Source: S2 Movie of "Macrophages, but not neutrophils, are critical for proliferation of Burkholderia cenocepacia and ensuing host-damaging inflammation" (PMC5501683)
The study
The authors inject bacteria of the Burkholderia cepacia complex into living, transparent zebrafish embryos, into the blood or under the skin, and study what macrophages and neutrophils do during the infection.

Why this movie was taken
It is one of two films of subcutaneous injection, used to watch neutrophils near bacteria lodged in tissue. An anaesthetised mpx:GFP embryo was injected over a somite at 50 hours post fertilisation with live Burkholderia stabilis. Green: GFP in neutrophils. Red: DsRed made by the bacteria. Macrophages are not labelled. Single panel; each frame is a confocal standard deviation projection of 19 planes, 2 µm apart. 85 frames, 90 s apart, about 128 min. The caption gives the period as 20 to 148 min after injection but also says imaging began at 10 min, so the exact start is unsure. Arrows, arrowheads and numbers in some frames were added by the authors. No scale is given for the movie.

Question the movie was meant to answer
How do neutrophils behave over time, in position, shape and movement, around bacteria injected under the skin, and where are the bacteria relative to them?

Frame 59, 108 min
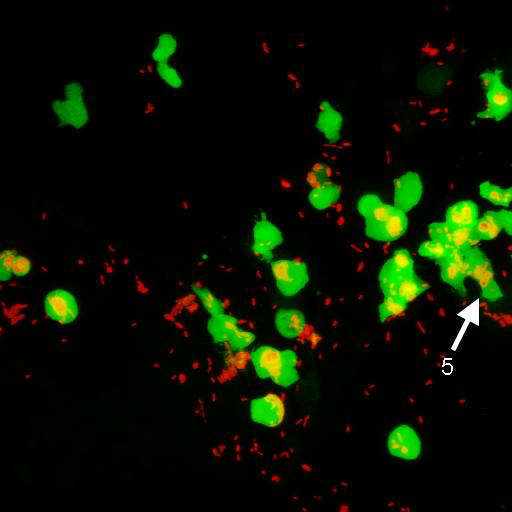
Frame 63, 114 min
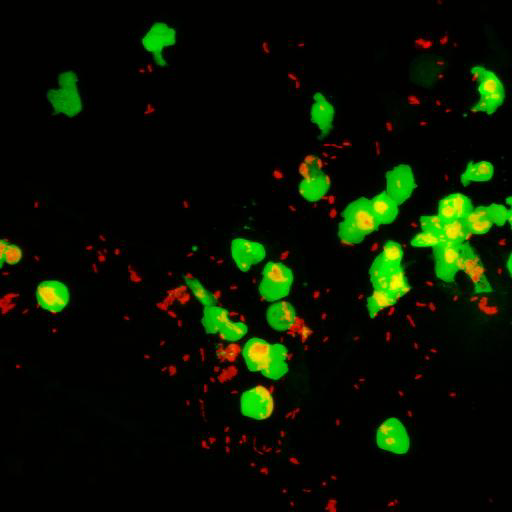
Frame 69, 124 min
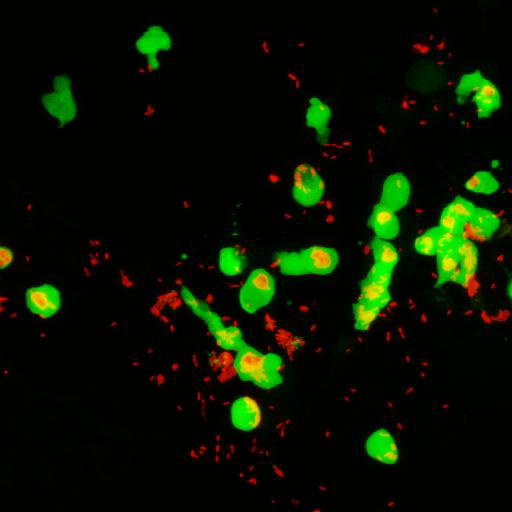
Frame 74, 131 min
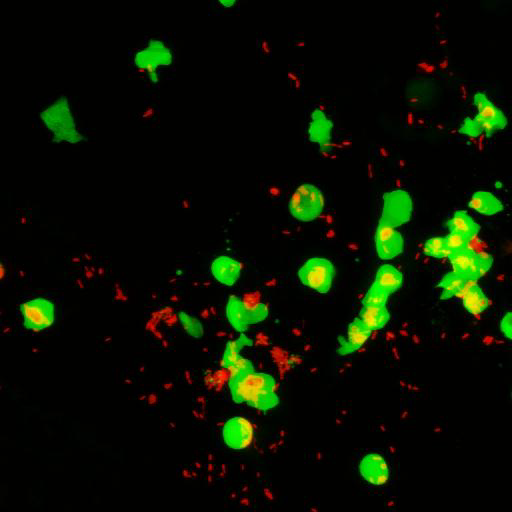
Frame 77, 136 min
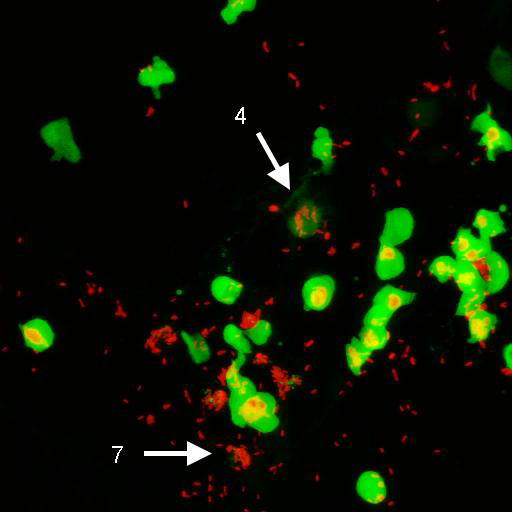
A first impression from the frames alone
Bacteria line a large GFP-poor compartment in a neutrophil that recovers before lysing. Seen: from 96 to 99 min one lobe dims and its rods form a ring around a GFP-poor centre while the other lobe stays bright. By 118 to 133 min the two lobes become one round GFP-positive body with rods still on the rim of a dim centre; it bursts at 134 to 136 min and leaves a rosette of rods. Inference: a spacious bacterial vacuole that swells, is kept within the cell for over half an hour, and may then rupture. Rods along the wall rather than filling the space would suggest attachment to the membrane. Intracellular Burkholderia vacuoles are known from macrophages, but this sequence in a living neutrophil looks unusual. The alternative is a leaking cell engulfed by a neighbour.

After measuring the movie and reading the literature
Neutrophil dims around bacteria, rounds up, then bursts
In one neutrophil full of bacteria, half of the cell suddenly dimmed with the bacteria inside it, the cell then rounded up and burst about 36-39 minutes later; the authors' movie legend already describes this cell, although they read it as bacteria spat out and taken up again.

The tests that would settle this, optical sections of cell 4 and a membrane or fluid marker, cannot be run on a projected movie, and everything below rests on one cell.

Neutrophil 4 carried a compact mass of red rods between two lobes. Within three to four frames (about 5 min) the upper lobe lost nearly half its projected GFP relative to the lower, and almost all rods moved into it. Four of four control cells showed no such drop. The rods spread to the edge of the lobe, leaving a clear hollow by about 108 min, later than first described. The cell became a sphere by f74-76 and burst at f77, leaving a hollow rosette. The recovery is one of shape; the small fall and return of total GFP lies within the drift of other cells.

It is probably one cell: its area is that of a single neutrophil for about an hour, and the rods come out of the lower lobe. No green haze appeared at dimming, whereas haze was clear at four of five known lyses; it was weak for cell 5, so a slow leak could be missed.

Were the bacteria expelled? One unmarked neighbour did release its clump and survived; green over that clump fell to near background within a frame. Over cell 4's rods green never fell below a mean of 74 before lysis, against 23 for free rods touching green cells. This leans towards bacteria kept inside a compartment that became spacious. Against it, the dim lobe has no bright rim of cytosol and its rods lie near the outer contour, so a diluted lobe or a phagosome open to the outside remains possible. Swelling to rupture is contradicted: the hollow keeps its size over the last 24 minutes. Attachment to a wall is untested.

The full sequence was seen in 1 of 7 numbered neutrophils that could be followed, and not in the second movie.

The source paper already reports it. Its S2 legend says neutrophil 4 seems to expel part of its contents with the bacteria, takes them up again and bursts after 35 min. Figs 5, 6, 7 and S6 do not show the event. Spacious phagosomes and reopening phagosomes are published in zebrafish neutrophils with other bacteria. What remains is a modest re-reading of one described cell.

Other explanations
1. Partial expulsion and re-uptake (authors' reading), or a phagosome that opens and recloses: 30%. For: rods shift to the periphery and are later enclosed; 1 unmarked neighbour visibly releases a clump and survives (f73-74, GFP on clump 143 to 51; cell GFP 196k to 168k to 201k in frames where it is not merged); reopening is published for zebrafish neutrophils. Against: green over cell 4's rods never approaches released levels, and no haze. A small opening, or a thin cell layer beside expelled rods in projection, cannot be excluded.
2. Dilute, swollen bleb or partly damaged lobe: 14%. For: no bright rim; a slow leak could escape the haze test. Against: contrast lasts over 30 min, whereas connected cytosol should mix (inference).
3. Leaking cell engulfed by a neighbour: 5%. Against: one-cell area for about an hour, rods come from the lower lobe. z overlap is untested.
4. Focus, drift or compression: 1%. Four of 4 control cells lack the drop. A nucleus is unlikely, since soluble GFP normally enters nuclei (established knowledge) and the dim region appears suddenly.

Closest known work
PMC5501683 (source; text passages and figures opened): the nearest. It describes this same cell's sequence; it differs only in calling it expulsion and re-uptake. Left as new: the measurement that the rods stay under green signal.
PMC8078660 (opened, passages): zebrafish neutrophils form spacious non-acidified Lc3-positive phagosomes with live S. aureus, with neutrophil lysis suggested. Same: spacious bacterial phagosomes in living neutrophils. Differs: organism; no sudden whole-lobe dimming in the passages read.
PMC12444860 (opened, passages): zebrafish neutrophil phagosomes reopen and reclose, expel and re-engulf S. aureus. Same: close to the authors' reading. Differs: organism, brief openings, no lysis in the passages read.
PMC5329019 (opened, passages): neutrophil vacuoles swell in vitro, by small amounts.
PMC5937589 (search abstract only, not opened): B. cenocepacia vacuoles in macrophages.

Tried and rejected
Two overlapping cells: unlikely on area and continuous tracking, z not testable. Leak at dimming: haze negative, but the test was weak for 1 of 5 known lyses. Whole-cell GFP recovery as evidence: dropped, within control drift. Bright rim of cytosol round an empty vacuole: looked for and not found. Swelling before lysis: not found. Early ring at 96-99 min: only partial by measurement. Colour bleed-through as the source of green on the rods: controlled and too small, though the cell outline there is itself set by green. The first crop of the releasing neighbour was misplaced and replaced by tracking.

